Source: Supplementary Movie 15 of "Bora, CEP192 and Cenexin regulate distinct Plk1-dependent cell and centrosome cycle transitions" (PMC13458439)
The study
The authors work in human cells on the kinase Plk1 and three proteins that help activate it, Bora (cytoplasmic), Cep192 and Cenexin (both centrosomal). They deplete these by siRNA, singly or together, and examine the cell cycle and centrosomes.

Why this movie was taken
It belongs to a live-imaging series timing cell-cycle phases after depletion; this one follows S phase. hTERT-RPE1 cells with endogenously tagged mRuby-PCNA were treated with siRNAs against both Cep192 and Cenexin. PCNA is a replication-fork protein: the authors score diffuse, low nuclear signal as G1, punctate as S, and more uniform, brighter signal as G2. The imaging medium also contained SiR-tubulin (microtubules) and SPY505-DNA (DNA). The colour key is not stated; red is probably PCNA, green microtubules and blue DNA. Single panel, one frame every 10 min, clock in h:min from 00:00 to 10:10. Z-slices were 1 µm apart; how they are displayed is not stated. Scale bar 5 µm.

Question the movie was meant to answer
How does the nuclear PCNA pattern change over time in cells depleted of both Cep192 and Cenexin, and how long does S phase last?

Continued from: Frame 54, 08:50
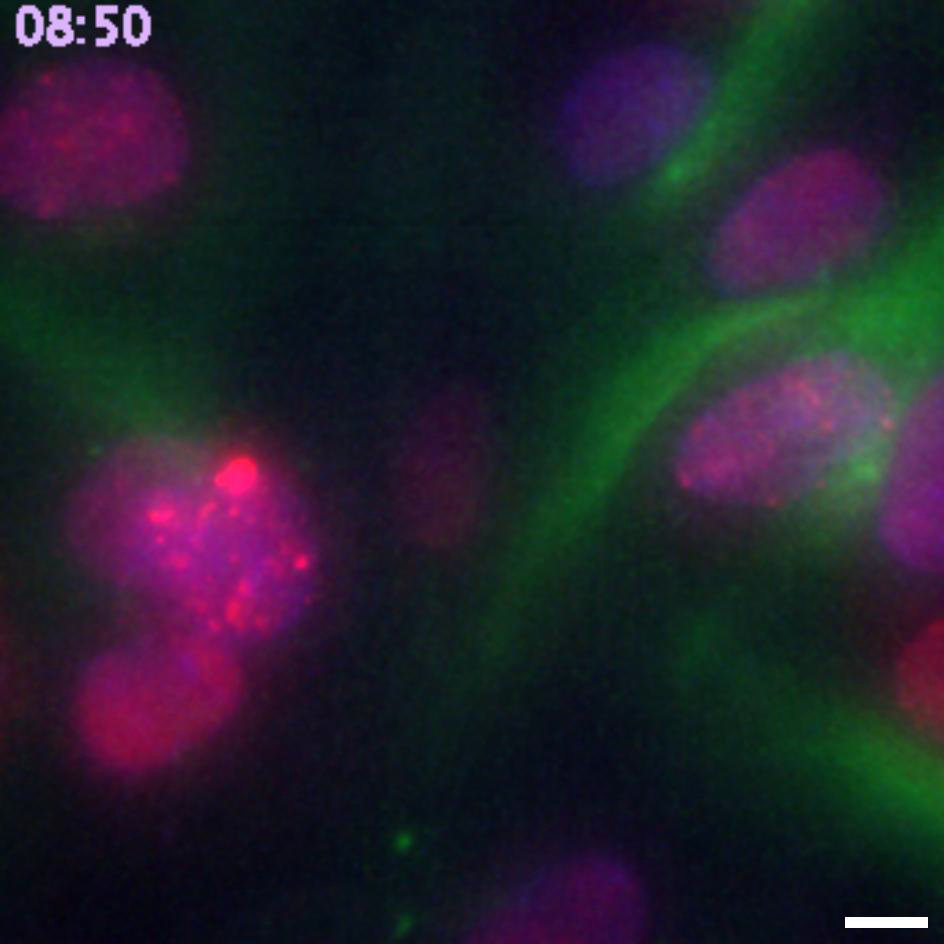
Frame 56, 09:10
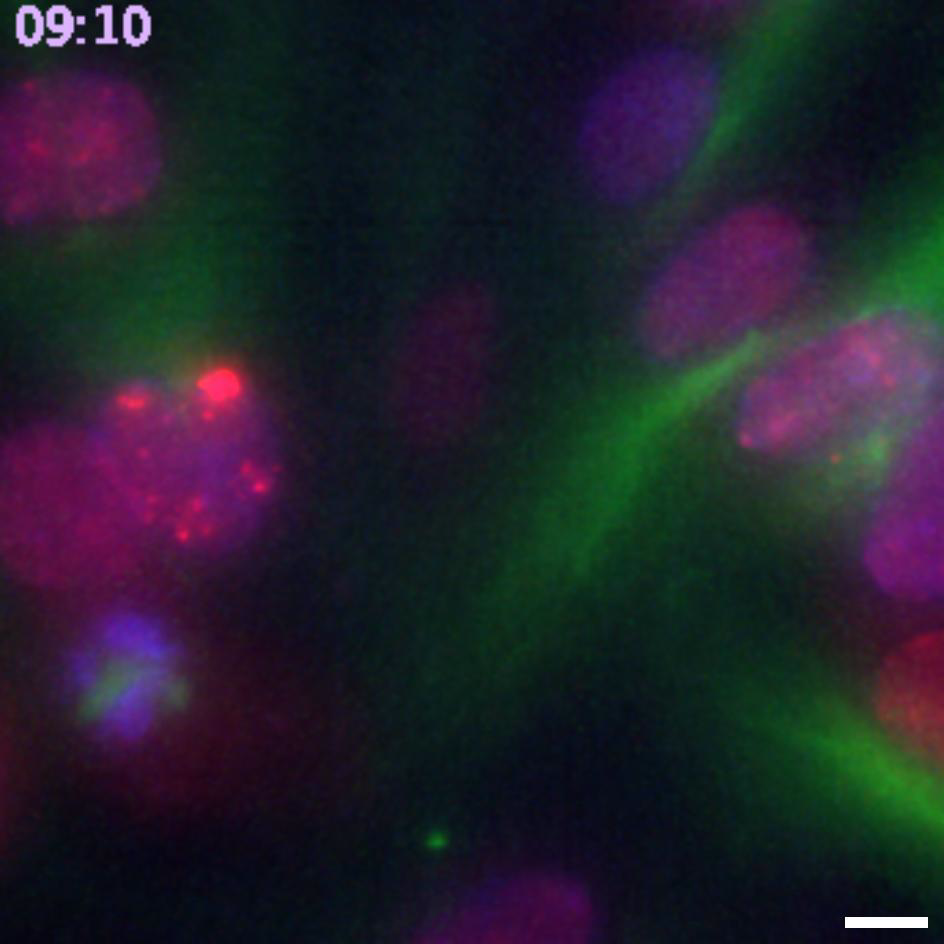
The lower cell has entered mitosis, confirming that its bright, smooth PCNA marked G2, not very early S. Its nucleus rounds up and loses its taper by 09:00, still holding PCNA. By 09:10 the envelope has broken down, leaving condensed chromosomes with microtubules among and beside them and only a faint PCNA haze spread outside. This is prometaphase, probably driven by Cdk1–cyclin B, with spindle fibres capturing kinetochores. The tubulin patches are weak and uneven, with less than a tenth of the integrated tubulin signal that the first mitotic cell showed at the same stage, so early assembly alone does not explain it. Lost Cep192, poor probe uptake or focus could; bipolarity is not yet clear. Smooth PCNA had been visible since at least 06:40, so its G2 lasted more than 2 h 20 min.

The central cell is finishing S phase focus by focus. Most interior PCNA sites disappear, leaving the dominant domain and a few peripheral clusters, so forks are probably terminating and unloading PCNA while the largest late-replicating blocks persist. Distinct foci have lasted about 8 h 50 min. The large upper and right-hand nuclei keep their spots, consistent with S phase.

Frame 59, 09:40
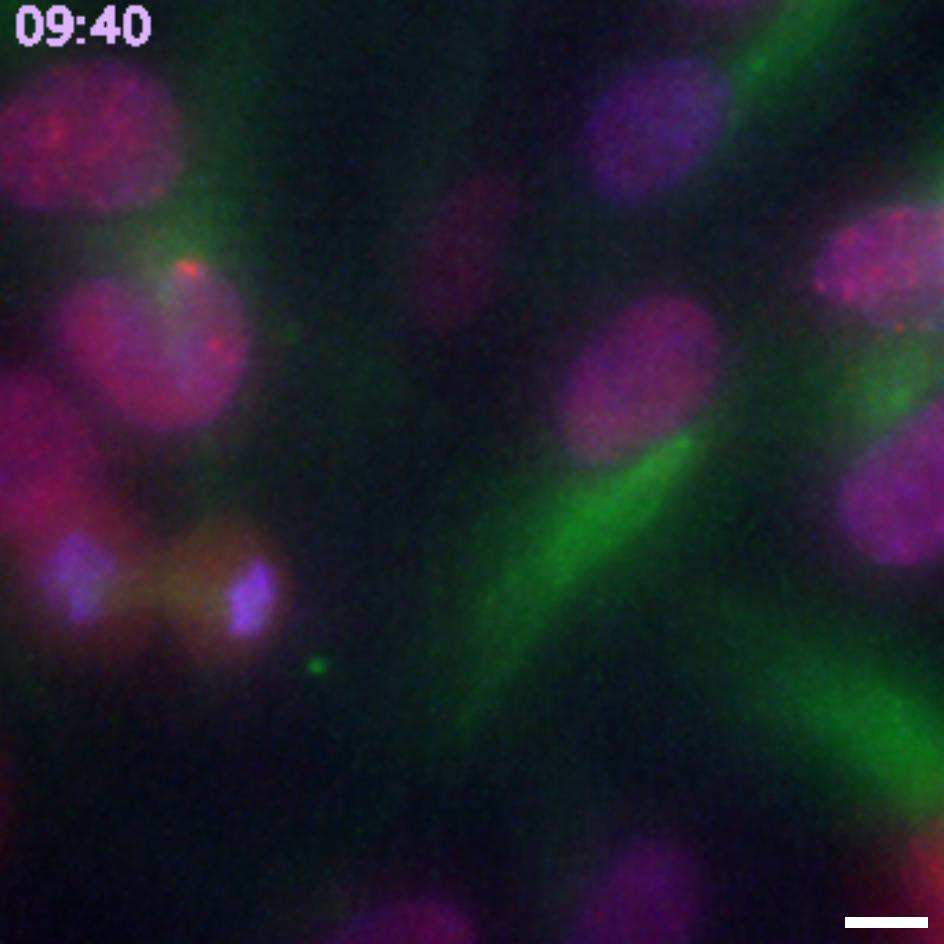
The central cell is completing S phase: its last fork clusters are terminating and unloading PCNA. Most peripheral foci fade between 09:20 and 09:30. By 09:40 the nucleoplasm is nearly even, at about the same level as before, with a shrunken remnant of the dominant domain beside the indentation and a small focus or two near the opposite rim. Neighbouring nuclei keep their spots, and the dominant domain's stepwise shrinkage from about 2 µm to 1 µm or less supports real completion over a focus shift. Visible foci have lasted about 9 h 20 min, a minimum for S phase, and G2 is imminent.

The mitotic cell built a bipolar spindle after all, but a sparse-looking one. It holds a metaphase plate between two poles at 09:20–09:30, then by 09:40 has separated its chromatids about 11 µm. Its spindle gives less than a tenth of the first cell's tubulin signal, although its chromosomes are sharp and other cells' interphase microtubules are still bright, so bleaching and gross defocus are unlikely. Poor microtubule nucleation after Cep192 loss or low probe uptake could explain it; this cell also showed hardly any microtubules before mitosis. Cytoplasmic PCNA narrows between the halves, suggesting furrow ingression. Envelope breakdown to anaphase again took 20–40 min, so this second division shows no prolonged arrest either, though residual Cep192 and Cenexin remain unknown.

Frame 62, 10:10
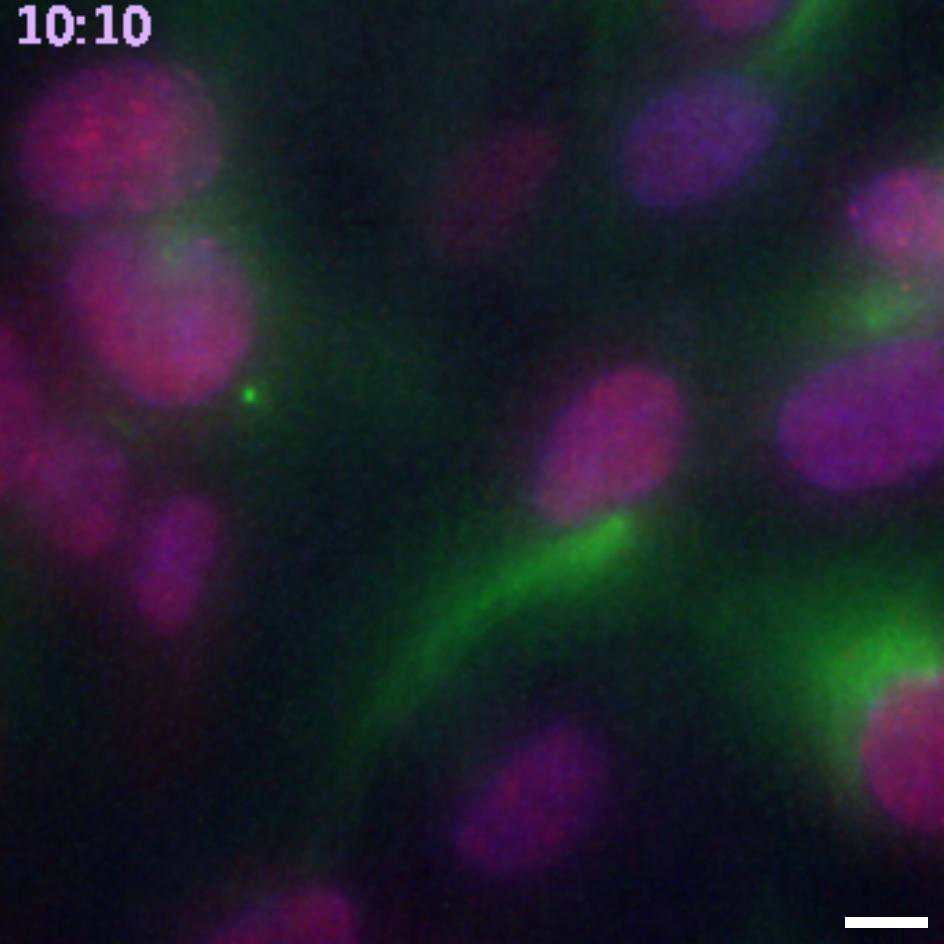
The cell followed from the start has completed S phase and entered G2. The dominant PCNA domain beside its nuclear indentation is small by 09:50, barely visible at 10:00 and gone at 10:10, leaving even, fairly bright nucleoplasm as the last forks unload their clamps. Neighbouring S-phase nuclei keep their spots, so focus loss is an unlikely explanation. Foci lasted from about 00:20 to 10:00, some 9 h 40 min. Because its onset was not captured, and its PCNA was already grainy at 00:00, that is a minimum. Double siRNA treatment therefore did not block orderly S-phase completion here, but proving a delay needs matched control cells and knockdown measurements.

The newly divided daughters are rebuilding nuclei: PCNA leaves the cytoplasm and concentrates in the chromatin between 09:50 and 10:00, as expected when resealed envelopes resume import. By 10:10 their chromatin has decondensed into smooth nuclei. A thin midzone bundle is visible at 09:50 and then fades, without the dense bundle the first division left, but abscission cannot be confirmed.

The tubulin spot travels about 17 µm to the G2 cell's edge, supporting a mobile remnant rather than a centrosome.

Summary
PCNA clamps hold polymerases at replication forks, so their pattern shows each cell's place in the cycle. The population was asynchronous after the double siRNA treatment. The cell followed from the start was finely grained at 00:00, showed its first distinct foci by 00:20 and had them throughout the nucleus by 01:10. These coarsened from about 03:20, and long-lived late clusters dominated from 05:30. The interior clusters broke up by 08:20. One large domain beside the nuclear indentation peaked around 08:50, then shrank and was gone by 10:10, when even PCNA indicated G2.

Two other cells divided. One lost its nuclear envelope by 01:30, reached anaphase by 02:00 and was rebuilding G1 nuclei by 02:50. The other held smooth, G2-like PCNA, broke down its envelope by 09:10, reached anaphase by 09:40 and had smooth daughter nuclei by 10:10. An upper-left nucleus lost its dominant late-S focus between 03:10 and 04:00. Two further nuclei carried small foci and were unfinished at the end; one of them, at the right, was already bright and grainy at 00:00. Several dim nuclei stayed diffuse, in G1 or quiescence. Cells migrated throughout.

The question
The movie answers this partly. The pattern change is clear in one cell: fine grain (00:00), foci (00:20–01:10), coarse clusters (04:10–08:20), one dominant domain (08:50), then even signal (10:10). This is the usual early-to-late order of mammalian replication, so S phase can run to completion after the treatment.

Foci lasted from 00:20 to about 10:00, some 9 h 40 min. That is a minimum, because the grain at 00:00 already exceeded that of smooth G2 nuclei and no G1-to-S transition was seen. In the paper's siControl S-phase movie, one cell with foci from its first frame reaches even PCNA by 04:30, and in the siCenexin movie one does so by 05:20. The stage with coarse clusters took roughly 3 h 20 min in that control cell and about 6 h here, whereas the final loss of foci was quick in both. This suggests a slow mid-to-late S phase after double depletion. These are single cells, all already in S at the start and possibly chosen as examples, with depletion unmeasured, so the size and cause of any delay stay open.

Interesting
First, one PCNA domain grew to about 2.5 µm beside the nuclear indentation, facing a microtubule-rich zone, and was the last to vanish. The control cell also forms a dominant rim domain late, so depletion is not needed to produce it. It could be satellite heterochromatin or the inactive X, which PCNA marks in late-S RPE1 cells (PMC3498190). I am confident of the domain but not its identity or any link to the indentation. EdU labelling with XIST or satellite FISH and H3K27me3 staining would test this.

Second, both mitoses took 20–40 min from envelope breakdown to anaphase and formed bipolar spindles, yet the second spindle gave less than a tenth of the first one's tubulin signal and left only a thin midzone. Cep192 recruits γ-tubulin to mitotic centrosomes (PMC4074188), so the second cell may have been better depleted, but uneven probe uptake is as likely because it was dim before mitosis too. The difference is clear, its cause is not. Staining Cep192, Cenexin, pericentrin and total tubulin in the same cells after filming would distinguish these.

Third, two compact tubulin spots lasted for hours and moved independently of nuclei. One can be followed without a break from the first cell's division bridge (02:50) to about 08:30, so it is very probably that division's midbody remnant. The other entered from below at about 04:00 and is only probably one. SiR-tubulin, a taxane-based probe, may help preserve them. CEP55 or MKLP1 versus γ-tubulin staining, a membrane marker and a probe-free tubulin reporter would test it.

